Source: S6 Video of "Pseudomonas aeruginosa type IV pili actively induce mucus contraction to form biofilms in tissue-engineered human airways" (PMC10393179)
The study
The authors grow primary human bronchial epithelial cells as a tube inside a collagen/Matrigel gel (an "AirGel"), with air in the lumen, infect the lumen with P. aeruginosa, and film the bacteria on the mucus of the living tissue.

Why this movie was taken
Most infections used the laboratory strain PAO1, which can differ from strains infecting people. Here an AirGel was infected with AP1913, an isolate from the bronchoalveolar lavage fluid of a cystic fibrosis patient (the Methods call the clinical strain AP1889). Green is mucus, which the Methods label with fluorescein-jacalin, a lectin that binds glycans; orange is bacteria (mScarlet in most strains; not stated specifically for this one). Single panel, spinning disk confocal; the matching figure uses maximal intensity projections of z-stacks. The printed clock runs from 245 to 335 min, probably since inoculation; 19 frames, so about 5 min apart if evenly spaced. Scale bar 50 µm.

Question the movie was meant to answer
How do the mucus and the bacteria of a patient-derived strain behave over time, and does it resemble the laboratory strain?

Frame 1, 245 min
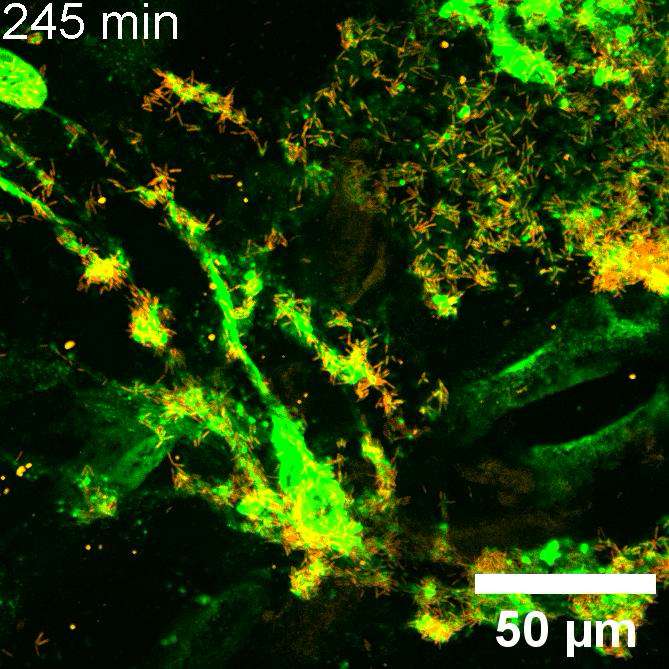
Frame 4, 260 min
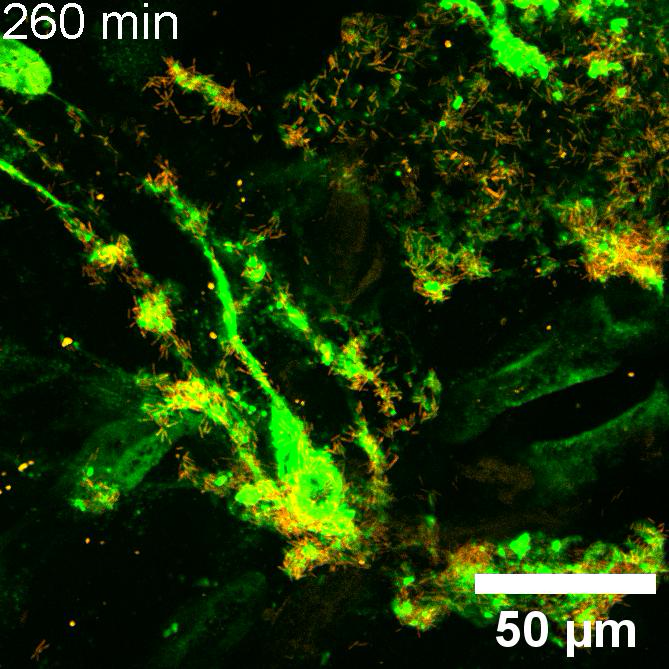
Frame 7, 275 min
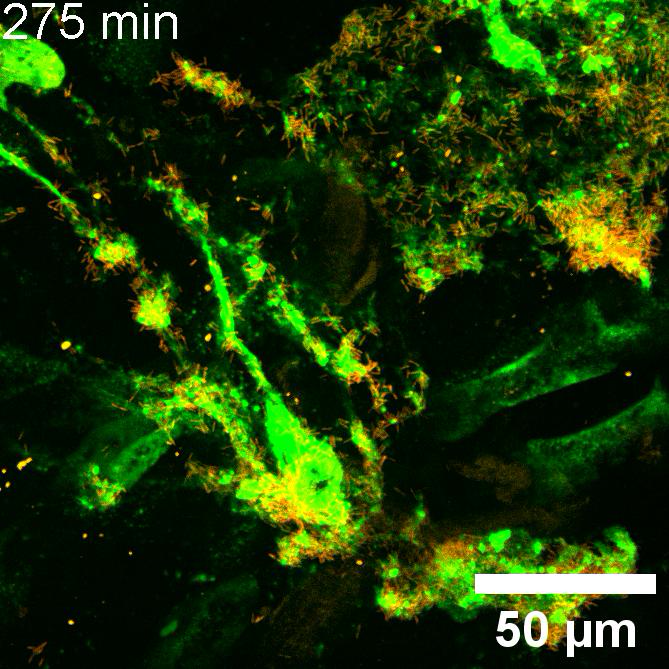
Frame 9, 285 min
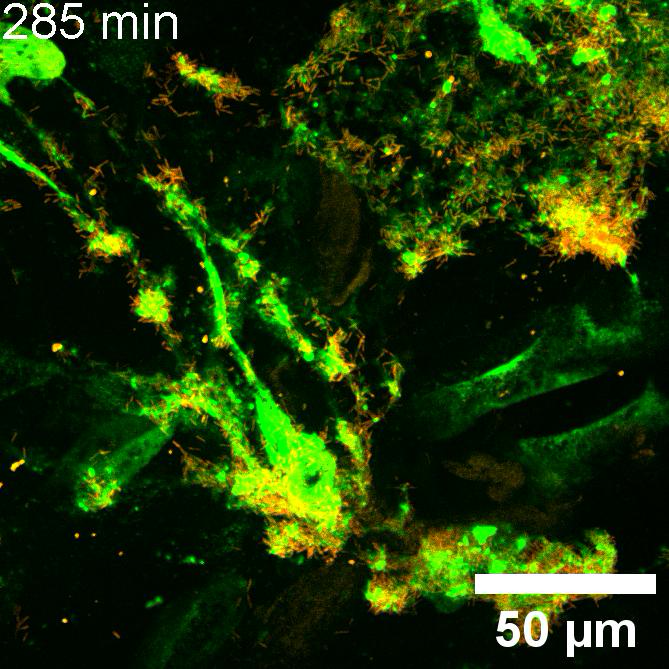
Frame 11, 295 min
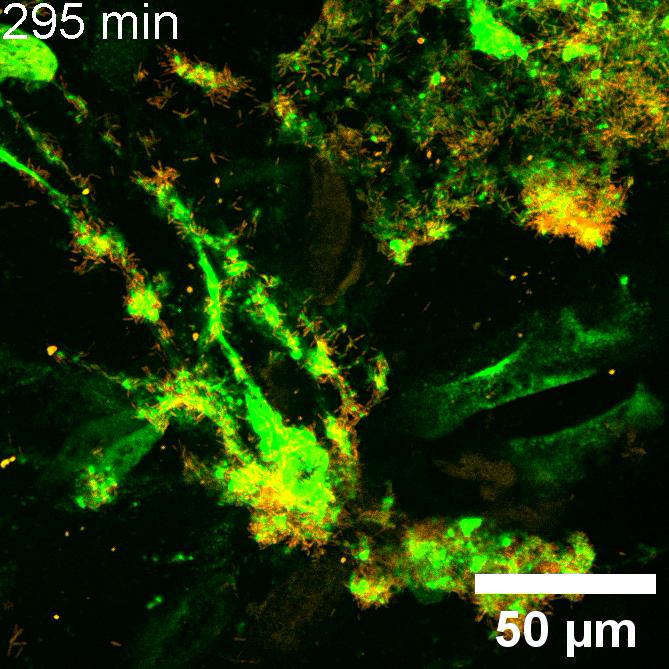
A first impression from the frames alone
Mucus strands pearl into discrete bacteria-rich beads as they contract. Seen: at 245 min the side strand is a fairly continuous, ragged line of mucin and rods. By 325-335 min it is a row of compact, rounded clumps joined by thinner connections. The thinner strand already carries two beads, and these become tighter while their spacing (about 20 µm by eye) stays roughly constant. Inference: a strand held at both ends cannot shorten freely, so local contraction may gather material into nodes and thin the links. This would be a second mode of remodelling, distinct from whole-patch contraction. Thinned links would also be natural sites for the gel to fragment. Capillary or elastic beading of a stretched viscoelastic filament could look similar.

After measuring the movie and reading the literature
A colonised mucus strand shortens and clumps
In this movie one of two bacteria-covered mucus strands shortens and gathers into tighter clumps, which looks like a local form of the mucus contraction the paper already reports; what pulls it was not tested here.

The first reader proposed that thin colonised mucus strands pearl into evenly spaced beads because they are held at both ends and cannot shorten. The tests that would show the cause are missing: there is no pilus mutant of this clinical strain, no 3D stack, and no long film of an uninfected strand.

Part of the observation is in the pixels. The side strand's main clump tightens, its area falling from about 125 to 99 µm², and its spread shrinks even without the uneven first frames. From about 310 min the upper strand separates into two clearer clumps. So 1 of 2 strands changes as described, late and modestly. Other measurements go against the claim. This strand was lumpy from the start. It shortens by about 28%, by hand-set landmarks, and its clumps approach to about 16 µm. Its lower link fills with bacteria, so variation along the whole strand falls, not rises. The thinner strand has the same two beads throughout, about 20 µm apart; they tighten in mucus but not in bacteria. Steady link thinning is seen in 0 of 2 strands.

The stronger case is S9, with a hyperpiliated mutant. The one strand measured, chosen because it changes, turns into separate round clumps within 85 min. In the first 30 min, on one path, signal variation rises from 0.38 to 0.58 while length falls from 75 to 54 µm. Two lower clumps fuse and a neighbouring cluster joins the row, so splitting, fusion and recruitment run together. One strand with pilus-less bacteria shows no net rise in 30 min, but its bacterial signal is noisy and its mucus flows. An uninfected patch holds an unchanging row of mucin grains over 28 min, judged by eye: beaded mucus exists without bacteria.

The source paper covers most of this. Clusters move along fibres and fuse, pili compact aggregates and mucus contracts. Fig 6c shows a lumpy strand collapsing, Fig 5d a row of aggregates, and Fig 4c beaded-looking strands. S9 Fig, the still version of this movie, was not supplied and only its legend was read. What is left as new is that one strand can divide into several clumps while it shortens; the paper's simulated cylinder shrinks as one body. Collapse of contractile material into foci is known from the actomyosin cortex.

I conclude that this is known contraction and fusion acting on uneven strands. A separate end-held pearling mode is not supported in S6. Unsaturated 3D films of many strands, with pilus mutants and uninfected strands followed equally long, would decide it.

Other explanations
1. Pre-existing beads merely tightening or becoming clearer as loose rods leave or background falls, about 0.15 alone and likely a contributor. For: thinner-strand beads present at frame 1; a stationary row of mucin grains in the uninfected S8 section; Fig 4c strands look beaded at t1 = 1.2 h; green falls over time. Against: the S6 side strand shortens; S9 shows real break-up.
2. Distinct end-held pearling or active contractile instability with a selected spacing, about 0.06. For: S9 makes a row of clumps; thinner-strand spacing is near 20 µm throughout. Against: two beads give one interval, so no wavelength; the only S6 strand that changes shortens, its clumps approach and its lower link fills. Whether either strand is held at its ends was not tested.
3. Passive capillary or elastic beading without bacteria, about 0.04. Against: no change seen in S8 (28 min) or S3 (120 min), both by eye. Not excluded over longer times.
4. Drift, focus or brightness as the whole effect, below 0.05. The main-clump trend survives dropping frames 1-3, and clumps can be followed through the movie.

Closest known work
Nearest opened: PMC10393179 (source): same clumping, fusion, contraction and strand collapse, with pilus genetics. Left as new: only the description that one strand can divide into several clumps while it shortens.
PMC5354522 (opened, passages): contractile instability of the actomyosin cortex in C. elegans, material collapsing into foci with a set spacing; different material, no bacteria.
PMC4565587 (search result only): dispersed N. gonorrhoeae gather by pili into round microcolonies on plastic or glass; no mucus strand.
PMC8132470 (search result only): model of pili-mediated cell and aggregate dynamics.
PMC5596833, PMC8620232 (search results only): normal airway mucus bundles and threads.
PMC11069407 (search result only): spheroid surface tension deforms collagen; loose analogue.
Seven title/abstract searches found no report of bacteria beading a mucus strand; they reach only openly licensed papers.

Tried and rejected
Automatic peak tracking of the upper side-strand clump jumped between sub-clumps, so hand landmarks were used later. The minimal-cost path took another branch in S6 frame 7 (56 µm) and moved onto a neighbouring cluster in S9 from frame 8. Peak counts were not useful: zero on the left strand because the path began and ended at the beads; falling 3 to 1 in S9. Whole-path variation in S6 falls, opposite to the claim. No wavelength analysis: two beads give one spacing. S8 and S3 judged by eye only. Not run, as the tool calls were used up: the same measurement on an uninfected strand, and more strands in S9.

